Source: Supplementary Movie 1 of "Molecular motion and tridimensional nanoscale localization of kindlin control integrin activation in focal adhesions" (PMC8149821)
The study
The authors track single proteins in living mouse embryonic fibroblasts spread on fibronectin-coated glass, to learn how integrins and the proteins that bind and activate them move inside and outside focal adhesions, the integrin-based contacts with the substrate.

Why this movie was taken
It compares two integrin activators, wild-type kindlin-2 (left panel) and talin-1 (right panel), in separate cells. Each is fused to a photoconvertible Eos tag (the movie legend says mEos2 for both; the paper's construct for talin is tdEos). A few molecules at a time are photoconverted at 405 nm and excited at 561 nm, so single molecules appear as bright spots on a dark, noisy background. The opening image, labelled Paxillin, shows co-expressed GFP-paxillin, which marks focal adhesions; blue lines then outline these adhesions. TIRF illumination, 50 Hz acquisition (20 ms per frame), about 20 s, played at 0.6x speed; clock in seconds. Scale bar 1.6 µm.

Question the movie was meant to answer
How do single molecules of each protein behave inside and outside the outlined adhesions, and do the two proteins differ?

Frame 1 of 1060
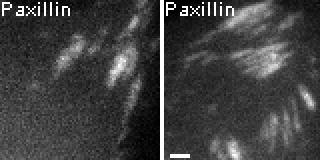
Both fibroblasts are gripping fibronectin through mature focal adhesions, plaques where clustered integrins span the membrane and connect the matrix to actin bundles. GFP-paxillin, a scaffold protein recruited to the cytoplasmic side, reveals them as elongated streaks one to a few micrometres long, sitting above a dimmer, diffuse membrane-proximal and cytosolic pool. Neighbouring streaks run roughly parallel, as expected if they are drawn out along the pull of actomyosin stress fibres, though actin is not labelled. In the kindlin-2 cell, a few separate adhesions lie near what is probably the cell edge, where the background drops to dark. The talin-1 cell has more adhesions, some packed side by side into broad, ribbed plaques, and their orientation differs between groups, suggesting several directions of traction.

From other work, talin and kindlin bind separate sites on the β-integrin tail and together favour the active, ligand-binding state. Talin also links integrin to actin, whereas kindlin binds membrane phosphoinositides and paxillin. How each activator reaches integrin, from the cytosol or by diffusing along the membrane, is what tracking can test. This image shows only where adhesions stand; no kindlin or talin molecule is visible yet, and the different adhesion patterns cannot be attributed to either protein.

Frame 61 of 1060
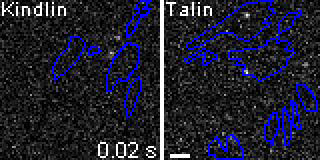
Single activator molecules can now be placed relative to the adhesions. The two clearest kindlin-2 candidates lie on membrane between adhesions, one only a few hundred nanometres from the edge of a large plaque. The two brightest talin-1 spots fall within adhesion outlines, one deep in a broad plaque and one just inside the border of another, while a fainter candidate lies outside.

Each compact spot probably marks a molecule held at the membrane or on a partner such as integrin, since a protein diffusing freely through cytosol would smear over much of a micrometre in 20 ms and leave the thin TIRF layer. Kindlin outside adhesions would fit binding to membrane lipids, and talin inside them would fit anchorage to integrin and actin, but these are guesses from a handful of molecules. One exposure shows position, not mobility, and plaques that look empty still hold unconverted, invisible protein.

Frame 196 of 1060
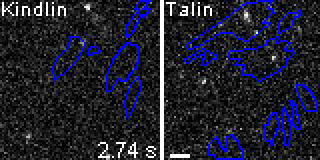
Talin-1 is being held in place for seconds. One site deep in the upper plaque carries signal from 0.02 s to 2.74 s, though it dims and brightens. Another, at the border of the broad plaque, lasts for 2.1 s before it empties. Anchorage to integrin and actin would explain this, although blinking or replacement by a neighbour at a crowded site could mimic one long-lived molecule. Talin also stays put at a few sites outside the outlines, one of them from 0.66 s onward, perhaps on small or nascent integrin clusters.

Kindlin-2 turns over faster overall. At 0.46 s several molecules dot the membrane outside adhesions, and most of those positions are empty by 0.90 s, through diffusion, unbinding, bleaching or blinking. Two kindlins inside adhesions hold their positions for about 0.6–0.7 s (0.30–0.90 s in one, 0.34–1.06 s in another), when free membrane diffusion would probably have moved them several hundred nanometres, so they are likely bound. Kindlin also reappears at spots beside adhesions, and one spot next to the large plaque is occupied until 0.38 s and again from 0.86 to 1.62 s. The earlier inside-versus-outside contrast was too simple, since both proteins occupy both compartments.

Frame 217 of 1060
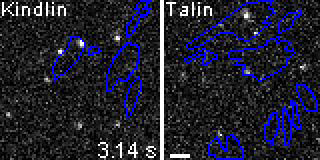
Kindlin-2 now shows two behaviours side by side: stable holding and fast wandering. One molecule just inside the tip of an adhesion is faint at 2.74 s, then keeps its place until 3.14 s, probably bound to integrin in the plaque. Two others also hold still outside the outlines, one between neighbouring adhesions from about 2.78 to 3.14 s and another farther away until at least 3.06 s. Integrins outside adhesions could hold them there.

Beside the first adhesion, kindlin spots change position between samples, some blurred as if moving during the exposure. By 3.06 s one sits on the adhesion's border and remains there at 3.14 s. That could be membrane diffusion followed by capture, but direct arrival from the cytosol or a newly converted molecule would look similar.

Talin-1 still occupies its upper-plaque site, while another plaque signal is lost by 2.86 s and a border site lights up by 2.94 s. Outside, one talin stays within a small region.

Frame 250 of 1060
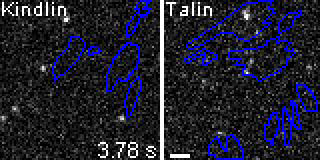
Talin-1 stays anchored while the clearest kindlin-2 binding events end. The kindlin in the adhesion tip and the one between adhesions both hold through 3.38 s and are gone by 3.46 s, after roughly 0.6 s each. Unbinding, bleaching or blinking could end either. The kindlin I described reaching the adhesion border has left that spot by 3.26 s, so any capture there was brief. Kindlin then appears mainly outside the outlines: some molecules stay nearly still for about 0.1 s, while others come and go around the lower tip of one adhesion. This fits repeated, short membrane contacts, but direct landing from the cytosol remains possible.

Talin persists at its upper-plaque site and at the border site first lit at 2.94 s. By 3.70–3.78 s the upper signal looks elongated or double, so neighbouring talins probably contribute to its long apparent dwell. Outside, one talin still wanders within about half a micrometre, suggesting confinement.

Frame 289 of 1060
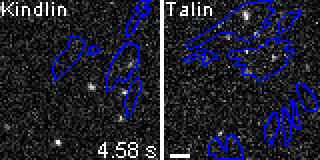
Kindlin-2 again shows long stable holding outside adhesions, alongside visits that are quickly lost. Beside the lower tip of one adhesion, kindlin signal returns to the same place from 3.78 to 4.34 s and again at 4.58 s, dimming out at 4.46 s. I earlier read activity here as repeated short contacts, but a persistent binding site, perhaps a small integrin cluster, now fits better; one blinking molecule or successive molecules could occupy it. Another kindlin holds between adhesions from 4.34 to 4.58 s, blurring and sharpening without clear displacement, and a third stays put farther away from 4.46 s. Within the large adhesion, one held at 3.94–4.06 s is gone by 4.18 s, so location inside a plaque does not guarantee a long visible dwell.

Talin-1 keeps its upper-plaque and border sites, despite dimming. It also recurs just outside the upper plaque from 4.06 s, while the roaming talin outside stays within about 0.3 µm, strengthening the case for confinement.

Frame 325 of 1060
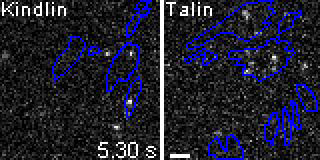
Kindlin-2 keeps forming holds outside adhesions while short visits come and go around them. One kindlin appears between the small adhesion and the large plaque by 4.70 s and stays there through 5.30 s, despite dimming, so something immobile, perhaps sparse integrin, probably holds it. The kindlin between adhesions is gone at 4.70 s, but signal returns to almost the same place at 5.06 s and is lost again by 5.18 s. A lasting binding site or one blinking mEos2 could explain that return. The lower-tip hold ends by 4.82 s. Inside the narrow adhesion, kindlin appears by 5.18 s and keeps its position at 5.30 s; faint signal remaining at the tip argues against simple sliding from there.

Talin-1 still holds its upper-plaque and border sites. Deeper in the broad plaque, two sites less than 1 µm apart flicker separately, then both light up at 5.18 and 5.30 s, consistent with separate anchored talins. Beside this plaque, talin stays within about 0.3 µm, so confinement also persists outside.

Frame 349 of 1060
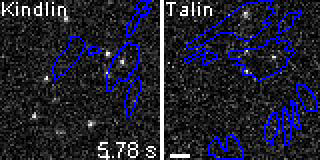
Kindlin-2 is switching between held and mobile states, both inside and outside adhesions. The molecule between the small adhesion and the large plaque is still in place at 5.78 s, so that site has now been occupied for over 1 s. Inside the large plaque, kindlin holds near the lower border from 5.34 to 5.74 s and is then lost; another kindlin, about 1 µm away, lights up just before it goes, so a second molecule has arrived rather than the first having moved. Below the narrow adhesion, a kindlin that is compact and still at 5.30–5.42 s steps about 0.3 µm away by 5.46 s, blurred at first, and by 5.58 s is about 0.8 µm from where it was held, then is lost. Release from a tether while still on the membrane would look like this. On open membrane, away from any outlined adhesion, another kindlin stays within about 0.2 µm from 5.54 s through 5.78 s, so something can hold it there too.

Talin-1 keeps its upper-plaque, border and one deep plaque site, despite dimming. The confined talin beside the broad plaque disappears by 5.62 s, through release, bleaching or blinking.

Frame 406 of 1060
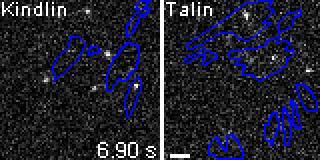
Kindlin-2 is held at two sites just outside adhesions for as long as many talins stay inside them. The site between the small adhesion and the large plaque empties at 5.82 s, but kindlin is back at the same place by 6.18 s and stays through 6.90 s. A blinking molecule or a replacement on the same partner could both do this. A second kindlin site, at the lower tip of the neighbouring adhesion, stays occupied throughout, despite dimming at 6.54 s. Sparse immobile integrin could explain both, by holding one molecule or successive ones.

Visible kindlin holds inside adhesions are shorter here: two adhesions each keep one in place from 6.54 to 6.74 s, then lose it by 6.90 s. Three kindlins on membrane near the narrow adhesion at 6.18 s are gone by 6.34 s, through diffusion, release, bleaching or blinking.

Talin-1 keeps its upper-plaque and deep broad-plaque sites, while a lower-border signal disappears by 6.90 s. Talin also holds at the edge of the notched adhesion from 6.18 to 6.74 s. Another talin, outside the broad plaque, stays nearly still before shifting about 0.3 µm, suggesting a loosened tether.

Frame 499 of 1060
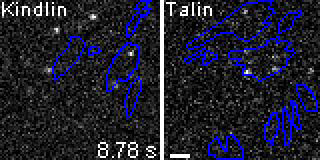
Kindlin-2's most durable visible hold, between the small adhesion and the large plaque, ends at 8.62 s, after 2.4 s without a break. At the neighbouring adhesion's lower tip, kindlin drops out at 7.7–7.9 s and returns to the same place until 8.74 s. A second kindlin appears about 0.6 µm farther along the flank at 8.54 s, while the first is still lit, so it is a separate molecule rather than the first one released. Kindlin also binds inside adhesions: one holds in the large plaque from 8.18 to 8.78 s while another occupies that plaque's lower tip from 8.38 s, and the narrow adhesion's 6.90 s site is occupied again from 7.58 to 8.46 s, suggesting a reusable binding site or a blinking molecule.

Talin-1's deep broad-plaque site persists throughout. The upper-plaque signal fades at about 7.3–7.9 s and returns about 0.2 µm away, so its long apparent hold probably involved several neighbouring talins. Outside, the talin beside the broad plaque finishes a shift of about half a micrometre by 7.02 s and remains close to its new place, consistent with re-anchoring after brief movement.

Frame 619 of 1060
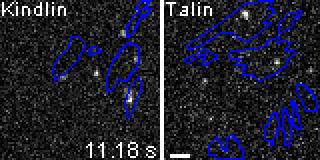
Talin-1 is being held for seconds outside adhesions as well as inside, while kindlin-2 mixes brief visits with holds of up to about 1.7 s. Two talin sites on membrane well clear of the outlines barely shift: one to the side of the broad plaque carries signal from 8.78 to 11.18 s, and another appears by 9.18 s and stays. These look firmly anchored, perhaps to small integrin-actin assemblies too sparse to be outlined by paxillin, unlike the outside talin that roamed earlier. Inside, talin keeps its upper-plaque site, while the broad-plaque border site blinks off for about 0.3 s near 9.8 s and is lost at 11.10 s, through release, bleaching or blinking.

Kindlin keeps its flank site until 9.94 s, and two sites on open membrane hold it for roughly 0.5 and 0.8 s, while most other outside positions empty quickly. The kindlin in the large plaque's lower tip moves about 0.4 µm within the tip near 8.9 s and is lost after 9.42 s, so it was held loosely or replaced by a neighbour. Kindlin then occupies the narrow adhesion from 10.14 to 11.18 s, so it can bind stably there; by the end the signal looks elongated because a second kindlin about 0.5 µm away lights up beside it.

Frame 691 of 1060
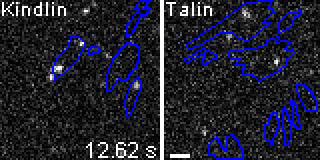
Kindlin-2 gathers at one adhesion while its hold in another breaks up. In the narrow adhesion, the elongated signal is two kindlins about 0.5 µm apart that are lit together: the lower one, held since 10.14 s, is lost after 11.86 s, only the upper part remains at 11.90 s, and it then goes too. Around the adhesion farthest to the side, one kindlin lies at the outer border at 12.14 s and one lies about 0.7 µm away inside by 12.38 s, compatible with diffusion across the boundary or a new arrival. By 12.62 s this adhesion has kindlin near both ends. Outside, on membrane far from any outline, another kindlin stays fixed from 11.58 to 12.38 s and the same spot relights at 12.54 s; this place has held kindlin several times before, as has the gap beside the small adhesion, occupied again at about 11.8–12.1 s. Both suggest reusable binding sites or blinking molecules.

Talin-1 keeps its upper-plaque site and adds a steady one at that plaque's lower border from 11.66 s. The deep broad-plaque signal disappears at 12.02–12.46 s, then returns to the same place, as expected from blinking or rebinding at a stable site. Talin beside this plaque barely shifts through 12.38 s, supporting anchorage outside too.

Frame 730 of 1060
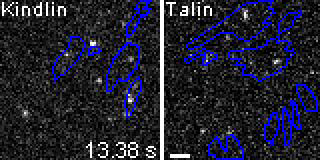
Kindlin-2 disperses from the lower end of the side adhesion but remains held elsewhere in that plaque. The two kindlins at its lower tip, one inside and one just outside, are still bright at 12.74 s, then go within about 0.1 s of each other and are largely gone by 12.90 s, through release, bleaching or blinking, so gathering there lasted about half a second. Near the middle, a fainter kindlin keeps its position from 12.74 to 13.38 s, probably bound to integrin. In the narrow adhesion, kindlin signal persists near the upper end, with dimming, while another brightens lower down at 13.14 and 13.38 s. Separate molecules at different sites explain this more simply than one shuttling over 1 µm. Outside, a spot on the border of the small adhesion, lit at 12.66–12.94 s, relights at 13.38 s in the same place, again suggesting a reusable site or a blinking molecule.

Talin-1 keeps its upper-plaque, lower-border and deep broad-plaque sites despite dimming. Outside the notched adhesion, talin disappears at 12.74–12.90 s and then returns within roughly 0.3 µm, consistent with blinking or rebinding at an anchored site, and another talin settles on that adhesion's edge from 12.98 s.

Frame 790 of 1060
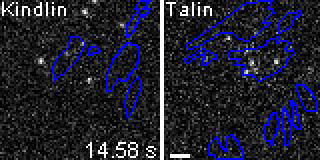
Talin-1 loses one of its longest-lived sites while the broad plaque gains others. The upper-plaque signal holds through 14.02 s and is largely gone from 14.18 s on, by release, bleaching or blinking. In the broad plaque, the deep site persists and a lower-border site lights at 13.86 s and stays on to 14.58 s. Signals between them brighten at slightly different places, probably neighbouring anchored talins. Beside the notched adhesion, talin keeps its position until 14.26 s, with a short gap, and then fades.

Kindlin-2 mixes brief visits with short holds. One holds beside the large plaque's lower tip at 13.62–13.78 s and is gone by 14.02 s. Around the small adhesion several kindlins overlap: one sits beside it until 14.02 s, a second holds inside from 13.98 to 14.50 s while blinking, and a third lies on the opposite flank until 14.26 s. Because they are lit together, this is several molecules sharing one small adhesion, not one exploring it. Another, on open membrane, is about 0.5 µm away after 0.16 s, compatible with membrane diffusion. The narrow adhesion's 13.38 s site empties by 13.78 s and relights at 14.42 s, supporting a reusable binding site or blinking mEos2.

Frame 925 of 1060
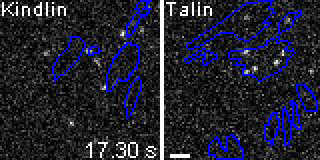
Talin-1 keeps using the same anchored sites, while kindlin-2 is held for over a second at two places outside adhesions and mostly passes through the others. On the far side of the broad talin plaque, two sites just under 1 µm apart light at different times (both at 15.94 s, one each at 16.42 and 16.86 s, both again at 17.30 s). Separate, blinking or exchanging talins explain this better than one molecule shuttling. The talin at the upper plaque's lower border holds through 16.6 s and is lost by 16.86 s.

Kindlin just outside the large plaque's lower tip is visible from 14.7 s, dim or missing around 16.42 s, then back at 16.86 and 17.30 s. On open membrane about 1 µm beyond the side adhesion, kindlin stays in one place from 14.7 to 16.1 s, where it was also held at about 10 s. Both cases fit lasting binding sites, perhaps sparse integrin, or blinking molecules. Kindlin inside adhesions is briefer, though one stays in the side adhesion's tip for 0.6 s (15.26–15.86 s). At 17.30 s, one signal between adhesions is stretched over roughly half a micrometre, probably a kindlin diffusing along the membrane during the 20 ms exposure, though two neighbours could look similar.

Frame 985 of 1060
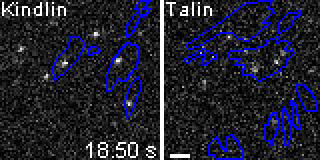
Kindlin-2 holds for several tenths of a second at individual sites, inside and outside adhesions, while open membrane empties quickly. Outside the large plaque's lower tip, the long-used site stays lit to 17.50 s. From 17.70 to 18.10 s a blurrier kindlin sits about 0.25 µm away, and it is gone by 18.30 s. A loosened tether before release would explain this, though a new arrival could too. The narrow adhesion next to that tip keeps kindlin from 17.70 to 18.10 s, loses it, then regains it in the same place at 18.50 s, again suggesting rebinding or blinking. Three kindlins in the gap between adhesions at 17.70 s are almost all lost by 17.90 s. By 18.30 s the side adhesion holds one inside, with another fixed just outside its tip since 18.10 s.

Talin-1 keeps its paired far-side sites and a third broad-plaque site despite dimming, while that third site's close neighbour is lost by 17.90 s. Talin also appears at the upper plaque's border at 18.30 s and stays, so anchored sites are still being filled.

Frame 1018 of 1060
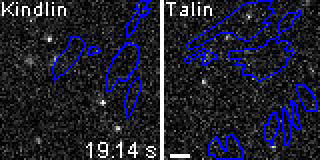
Kindlin-2's visible holds inside the adhesions end within about 0.3 s, and its signal shifts to the membrane outside. The side adhesion loses its kindlin by 18.74 s and the narrow adhesion by 18.82 s, through release, bleaching or blinking. In the large plaque, kindlin signal moves about 0.7 µm to the border by 18.62 s, stays there through 18.78 s, then vanishes, compatible with brief recapture or a second molecule. The kindlin beyond the side adhesion's tip outlasts these, holding from 18.02 to 18.90 s. Then two kindlins away from the adhesions, blurred at 19.06 s, become compact in place by 19.14 s, as if arriving molecules were caught, although noise and blinking also vary spot shape.

Talin-1's paired far-side sites fade by 18.94 s. On the opposite side of the broad plaque, three talins less than about 1 µm from their nearest neighbour are lit together, consistent with multiple anchors; two are lost by 19.14 s, while a fainter one at the plaque's border stays. The upper-plaque border talin persists, as does another outside, below the broad plaque, so anchorage remains possible in both compartments.

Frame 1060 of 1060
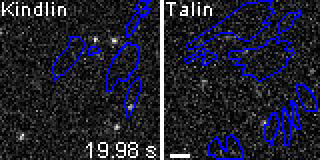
Kindlin-2 is now held mainly around adhesion borders. Beside the side adhesion, one kindlin stays put outside until 19.82 s, at an open-membrane spot that held kindlin twice before, and another sits on its border until 19.58 s. A third signal lies inside at 19.30 s; by 19.46 s kindlin occupies the upper edge, about 1 µm away, and holds there through 19.86 s. Diffusion and recapture could link the two, as could a new arrival. Of the two kindlins I read as freshly caught, one shifts away and is lost by 19.30 s, so any capture was brief, and the other's site relights at 19.98 s.

Talin-1 relights in the broad plaque at 19.30 s, and one site lasts through 19.70 s. Talin at the upper-plaque border, outside below the broad plaque, and from 19.2 s beside a slender adhesion persists despite dimming.

Overall, both proteins bind in both compartments, but talin more often looks anchored and kindlin more often brief or mobile, chiefly outside. Blinking and bleaching prevent reading these dwells as binding lifetimes.

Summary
Focal adhesions cluster integrins that link fibronectin to actin. From other work, talin and kindlin bind the integrin tail together; talin also binds actin, and kindlin binds membrane lipids and paxillin (PMC4749545 for paxillin). Here GFP-paxillin first marks the plaques, then sparse single molecules are followed for about 20 s.

Talin-1 mostly stays at fixed sites. The upper plaque keeps talin signal, with a fade near 7.5 s and a shift of about 0.2 µm, until about 14 s, and sites in the broad plaque dim, vanish and relight, probably through neighbouring anchored talins, blinking or exchange. Talin outside can be just as fixed: beside the broad plaque it roams over about half a micrometre early on, then signal stays at one place from about 8 s to the end.

Kindlin-2 relocates more. Many molecules outside are lost quickly, one steps 0.8 µm away from its holding place (5.42–5.58 s), and a stretched signal at 17.30 s fits membrane diffusion. Yet kindlin also holds inside adhesions, usually for tenths of a second but once for 1.7 s (10.14–11.86 s), and outside them, where one site is occupied for nearly 4 s with a 0.4 s break (4.62–8.62 s).

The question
The movie answers this partly. Both proteins show fixed and mobile behaviour, but the balance differs. Among spots followed for at least 0.2 s, talin holds last a median of about 0.8 s, and roughly 40% reach 1 s; kindlin holds last about 0.35 s, and about 5% reach 1 s. About a third of such kindlins outside adhesions wander (38 of 121), against 8 of 54 inside and 4 of 96 talins. Kindlin is nonetheless concentrated in adhesions, with a quarter of its detections in about a tenth of the area. So talin looks mainly anchored in both compartments, and kindlin alternates between holding and moving, most clearly outside. Displaced steps above chance are rarer for kindlin lacking its PH domain (Supplementary Movie 2) and commoner when a membrane anchor is added (Supplementary Movie 3), which fits travel along membrane lipids. Free diffusion inside adhesions is not resolved here, since bright trackable spots favour slow molecules. Direct entry from membrane into an adhesion is not shown either: the kindlins beside and inside the small adhesion at 14.02–14.42 s are lit together, so they are several molecules. One cell per protein, bleaching, blinking over seconds (known for the related mEos3.2, PMC7536177) and a possible tandem tag on talin, which could lengthen its visible dwell, prevent measuring binding lifetimes or bound fractions.

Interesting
First, kindlin returns repeatedly to a few places outside adhesions. One open-membrane spot is occupied in about eight episodes between 0.3 and 15 s, another near the side adhesion three times, and the gap beside the large plaque six times. About a fifth of outside holds lie at sites visited at least three times more than 1 s apart, far more than random placement gives. The first of these spots shows no extra paxillin in the opening image. Small integrin clusters below the paxillin threshold could do this; the recurrence is fairly certain, its cause is not, and one blinking molecule could explain some of it. Imaging integrin and paxillin at super-resolution alongside kindlin, and comparing an integrin-binding-deficient kindlin, would test it.

Second, talin returns to the same broad-plaque border site in six episodes (0.02–2.1, 2.9–6.8, 8.4–9.7, 9.9–11.1, 13.9–16.1 and 16.8–17.8 s). Plaques may contain discrete, reusable anchors rather than uniform binding. The recurrence is clear; rebinding versus Eos blinking is unresolved. Repeating it with a non-blinking dye on HaloTag-talin, and mapping site recurrence against chance, would separate them.

Third, kindlin sometimes steps away before disappearing (0.8 µm at 5.42–5.58 s; about 0.2 µm at 17.5–18.1 s), perhaps leaving integrin while still on the membrane. This is speculative, since new arrivals look similar. Full 50 Hz tracks of wild-type and lipid-binding-deficient kindlin would test whether release precedes membrane diffusion.

